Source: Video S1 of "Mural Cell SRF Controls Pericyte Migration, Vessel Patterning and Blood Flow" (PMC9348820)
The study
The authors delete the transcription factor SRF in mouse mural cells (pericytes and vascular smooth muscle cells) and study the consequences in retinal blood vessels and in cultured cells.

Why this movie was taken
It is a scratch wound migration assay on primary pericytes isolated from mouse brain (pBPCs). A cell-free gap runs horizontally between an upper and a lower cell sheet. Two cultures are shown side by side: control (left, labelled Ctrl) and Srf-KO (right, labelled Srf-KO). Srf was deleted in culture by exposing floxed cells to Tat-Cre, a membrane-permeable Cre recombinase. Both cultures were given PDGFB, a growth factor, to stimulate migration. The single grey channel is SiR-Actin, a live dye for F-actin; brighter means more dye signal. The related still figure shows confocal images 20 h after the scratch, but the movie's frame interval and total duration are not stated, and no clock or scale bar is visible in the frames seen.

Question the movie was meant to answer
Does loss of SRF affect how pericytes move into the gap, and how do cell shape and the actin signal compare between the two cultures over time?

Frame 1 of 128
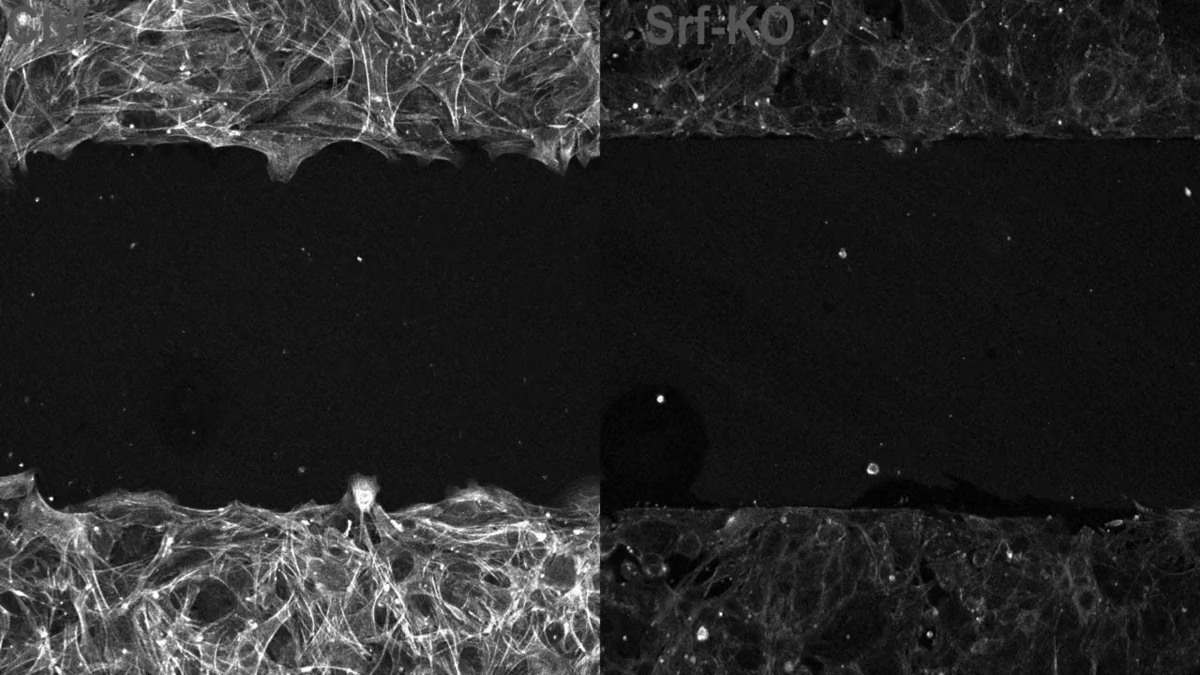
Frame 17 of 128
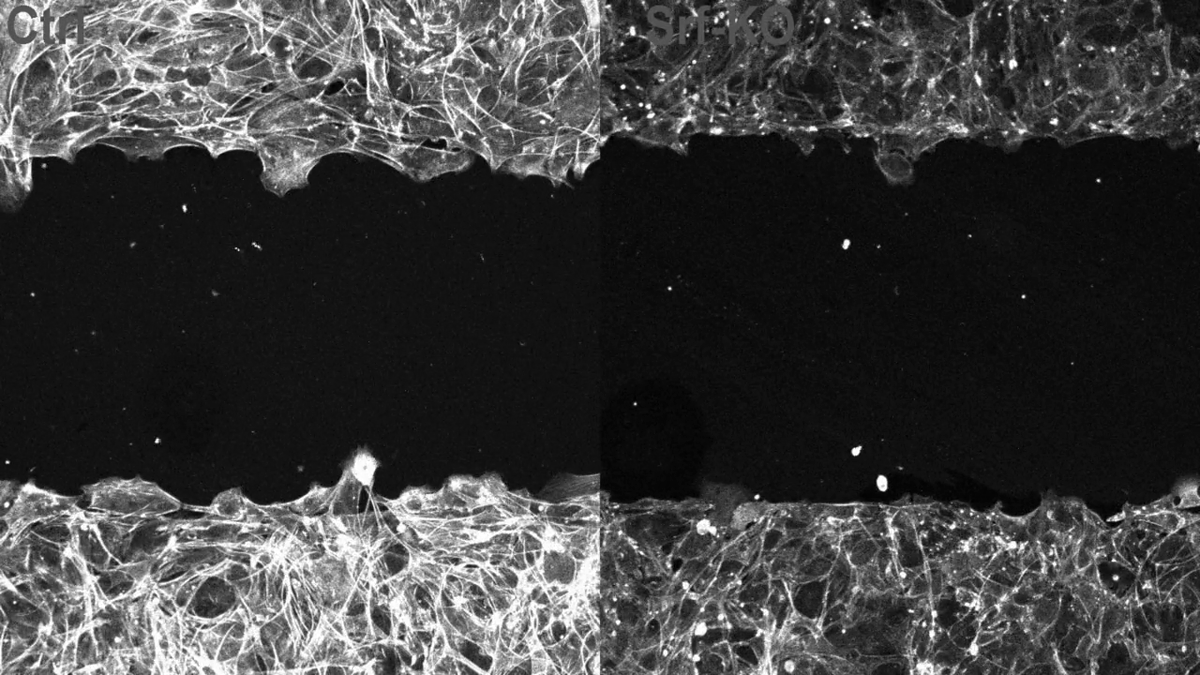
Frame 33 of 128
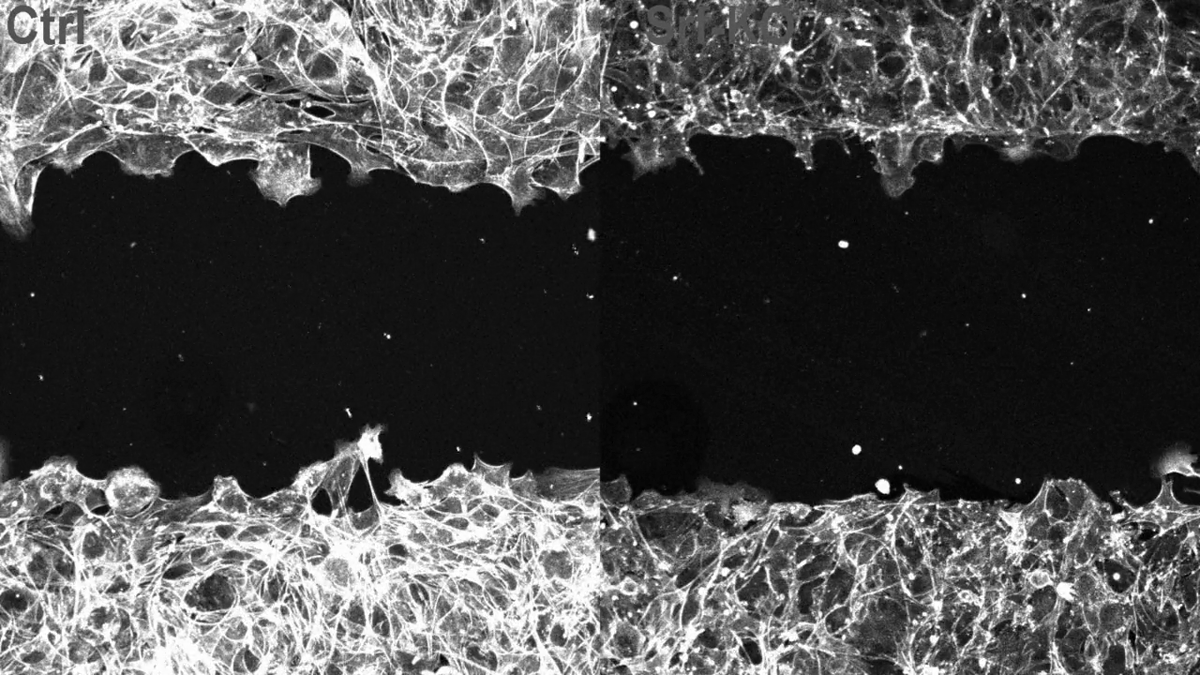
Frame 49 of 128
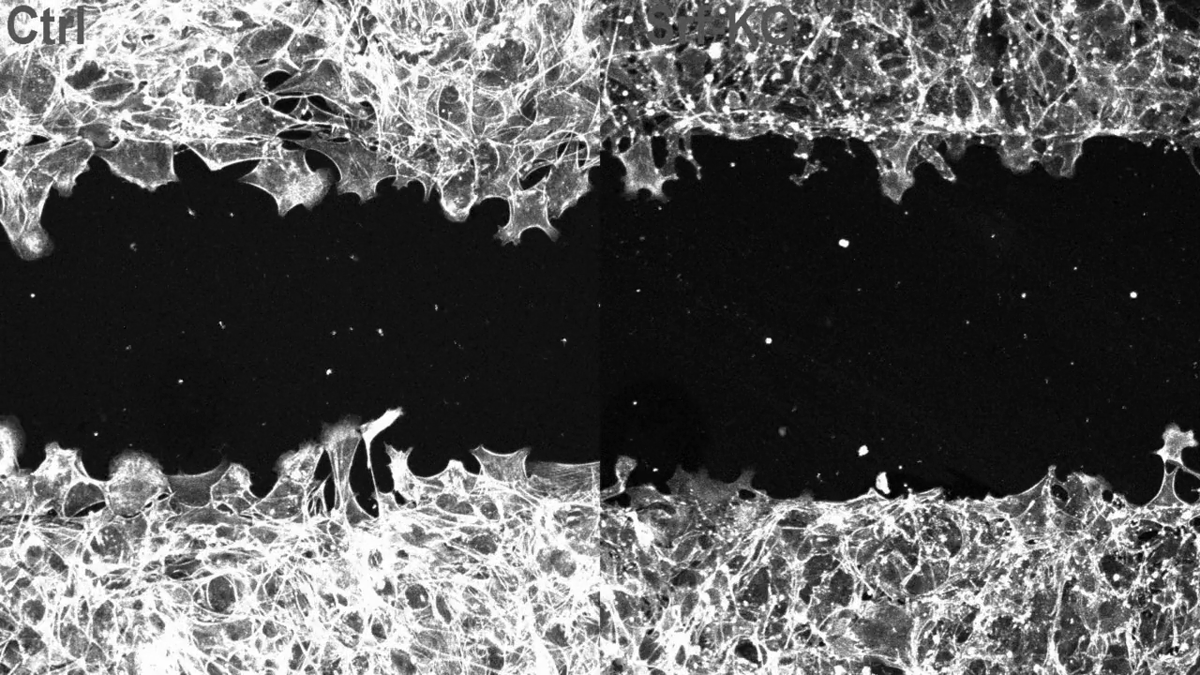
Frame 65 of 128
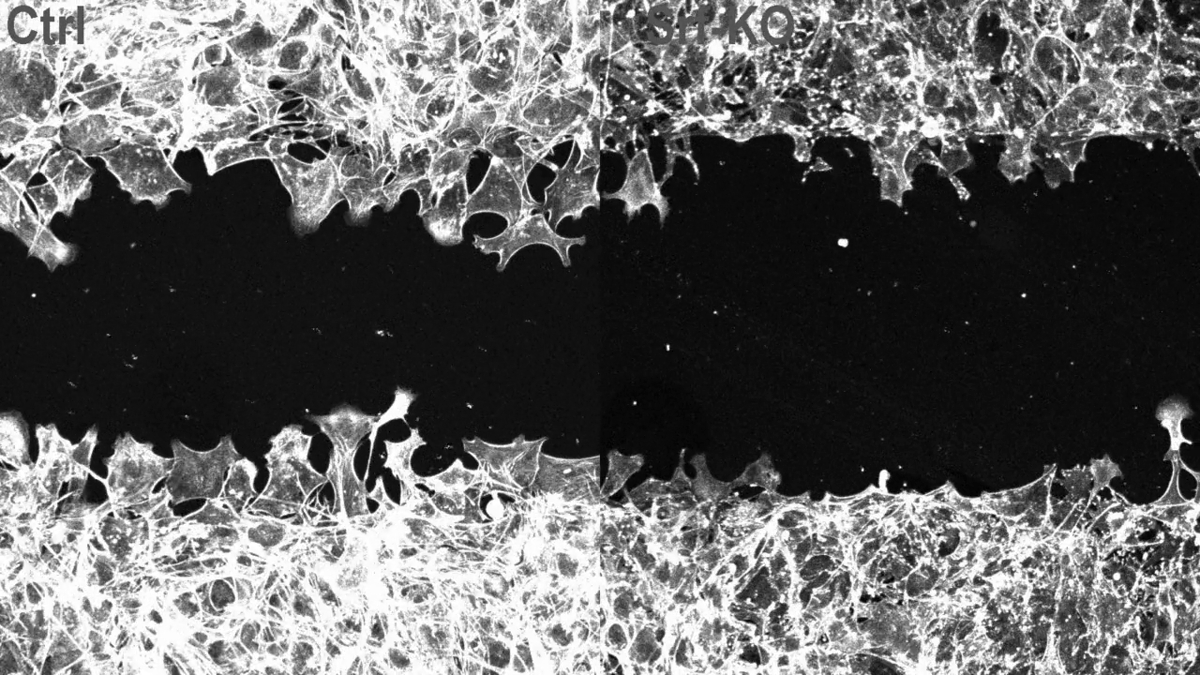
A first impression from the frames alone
Actin signal in Srf-KO catches up while migration falls behind. The two readouts change in opposite directions. At frame 1 the Srf-KO sheet is very dim beside control, yet both fronts first advance at about the same pace. From about frame 65 the Srf-KO sheet shows abundant bright strands and the apparent actin difference is much smaller, but its front is slowing to near arrest while control keeps moving. If low total F-actin were the limit, the deficit should be worst early. Inference: the limit may be how actin is organised or coupled to adhesions, or a reserve of SRF-dependent proteins that runs down during migration. Control saturates and dye loading rises, so part of the convergence is optical.

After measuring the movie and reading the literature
Actin catch-up in SRF-less pericytes is mostly dye loading
In one filmed field per genotype, pericytes lacking SRF slow down more than controls as they enter a wound, but their apparent catching-up in actin is probably mostly a live dye still soaking in plus saturated display, and the signal in readable cells stays well below control.

What could not be tested comes first: no movie here has equilibrated dye, matched phalloidin or replicate wells, so the cause of the brightening is inferred from one field per genotype.

The first reader saw the actin signal of SRF-deleted pericytes approach control while migration fell behind. I measured each separately.

Migration. After frame 17 the KO margin is slower than control in 14 of 14 margin-by-window comparisons, ending at 0.13 vs 0.56 px/frame. The equal start is weaker than claimed: averages match (0.83 vs 0.91, then 0.74 vs 0.71), but only 1 of 2 margin pairs does so; the top KO margin moves at half control speed from the first frames (0.45 vs 0.93). Frames 1-9 also depend on threshold and include a 3.8 px shift. The split begins by frames 17-33, not 65. The paper plots this kinetics: in Fig 2D (n=5) coverage overlaps for one or two hours, then KO flattens.

Actin. SiR-Actin was added at insert removal; no equilibration is described. The KO half opens with a burst of 13-16% per frame that ends within about eight frames; control has none. The burst lifts the low-percentile KO/control ratio from 0.27 to 0.50; later it reaches about 0.6. Bright strands converge while up to 40% of control lower-sheet pixels clip. In gap cells, where clipping is 7% or less, the median ratio is 0.57-0.62 from frame 49 on. Fig 2C, less saturated, shows KO dimmer at 20 h.

Evidence against this reading: the gap-cell mean ratio rises from 0.58 to 0.72 between frames 33 and 128, and in Video S2 the ratio, 0.54 at both ends, recovers from 0.36 over about 6 h as KO brightens. A modest true rise in KO F-actin is therefore possible; full catch-up is not seen.

The halves may not share a clock. Video S2 halves were recorded on different days. Fig 2C's KO panel matches movie frames near 94-100 and its control panel looks later than frame 128, though both say 20 h (by eye). Equal pace per frame need not be equal pace per hour.

So the inference that total F-actin cannot be limiting loses its base: a deficit persists wherever it can be read. Adhesion and organisation defects, with less total F-actin, are known after MRTF loss. SiR-actin at 500 nM slows HeLa wound closure and 750 nM was used here, but transwell migration, whose protocol lists no SiR-Actin, is also reduced. Nothing here shows mechanism. What is left is a caution about reading this movie's brightness as actin amount.

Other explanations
(a) First reader: F-actin recovers while organisation, adhesion coupling or a decaying reserve of SRF-dependent proteins limits movement. For: average early pace similar, later slow; late KO brightening in Video S2. Against: deficit persists in readable cells; the top KO margin is slow from the start; Fig 2E,F reports less actin-positive area and Actb; cells had 20 h Tat-Cre and 2 days recovery before replating. No adhesion, myosin or protein readout: mechanism untested. Full recovery of F-actin 0.05; modest partial recovery 0.3; protein reserve 0.1.
(b) The halves do not share a clock. For: Video S2 halves are stamped 12/2/2019 and 12/3/2019. Fig 2C labels both panels 20 h, but KO matches movie frames about 94-100 and Ctrl looks later than frame 128. Ctrl frame 1 is already ragged with no burst. Against: matching by eye only; a ragged control edge may be biology; the clues do not agree on one simple offset, so different intervals or a figure label are possible. That frame-by-frame synchrony is unsafe: 0.8.
(c) Accumulating dye slows actin-poor KO cells more. For: SiR-actin at 500 nM slows HeLa closure. Against: control keeps moving; transwell, whose protocol lists no SiR-Actin, is also reduced. No dye-free wound movie. As contributor 0.2.
(d) SRF is needed to sustain, not start, edge migration. For: average curve. Against: only 1 of 2 margin pairs starts equal; Fig 2D means part after 1-2 h. 0.2.
(e) Dim-edge segmentation fakes early KO progress: partly true for frames 1-9, not for 9-17.

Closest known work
Nearest, opened: PMC9348820 (source): same assay, slower migration, less F-actin, coverage curve; no actin-versus-time plot. Left as new: only that the movie's apparent actin convergence is mostly uptake and clipping, a reading caution and not biology. 
PMC12813672 (opened): Mrtfab-null fibroblasts have less phalloidin signal, lower F/G-actin, no well-defined stress fibres or focal adhesions; cites earlier SRF/MRTF motility and adhesion work (not opened). Same: actin and adhesion defects known. Differs: MRTF loss, fibroblasts, fixed stain. 
PMC12684325 (opened): SiR-actin 500 nM slows HeLa wound closure; same dye and assay type, no SRF. 
PMC8303455 (opened in part): SiR-actin fluorescence increases gradually with incubation in chick embryos. 
PMC5342149 (search summary only): active MRTF-A reorganises adhesions and suppresses B16F10 migration.

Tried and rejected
Sheet mean and p90 as actin measures: clipped. Threshold bg+10 for KO frames 1-9: loses the dim sheet, false 3.0 px/frame. Gap median as offset: includes free dye and noise, unstable at frame 1; darkest-area offsets (15 Ctrl, 8 KO) used. Duplicate frames: none. Drift: only at KO start. Common hourly axis from Fig 2C: not possible, panels imply different frames. Not run: interval on the gap-cell ratio, dye-free or equilibrated control (no such data), pixel-level match of Fig 2C.

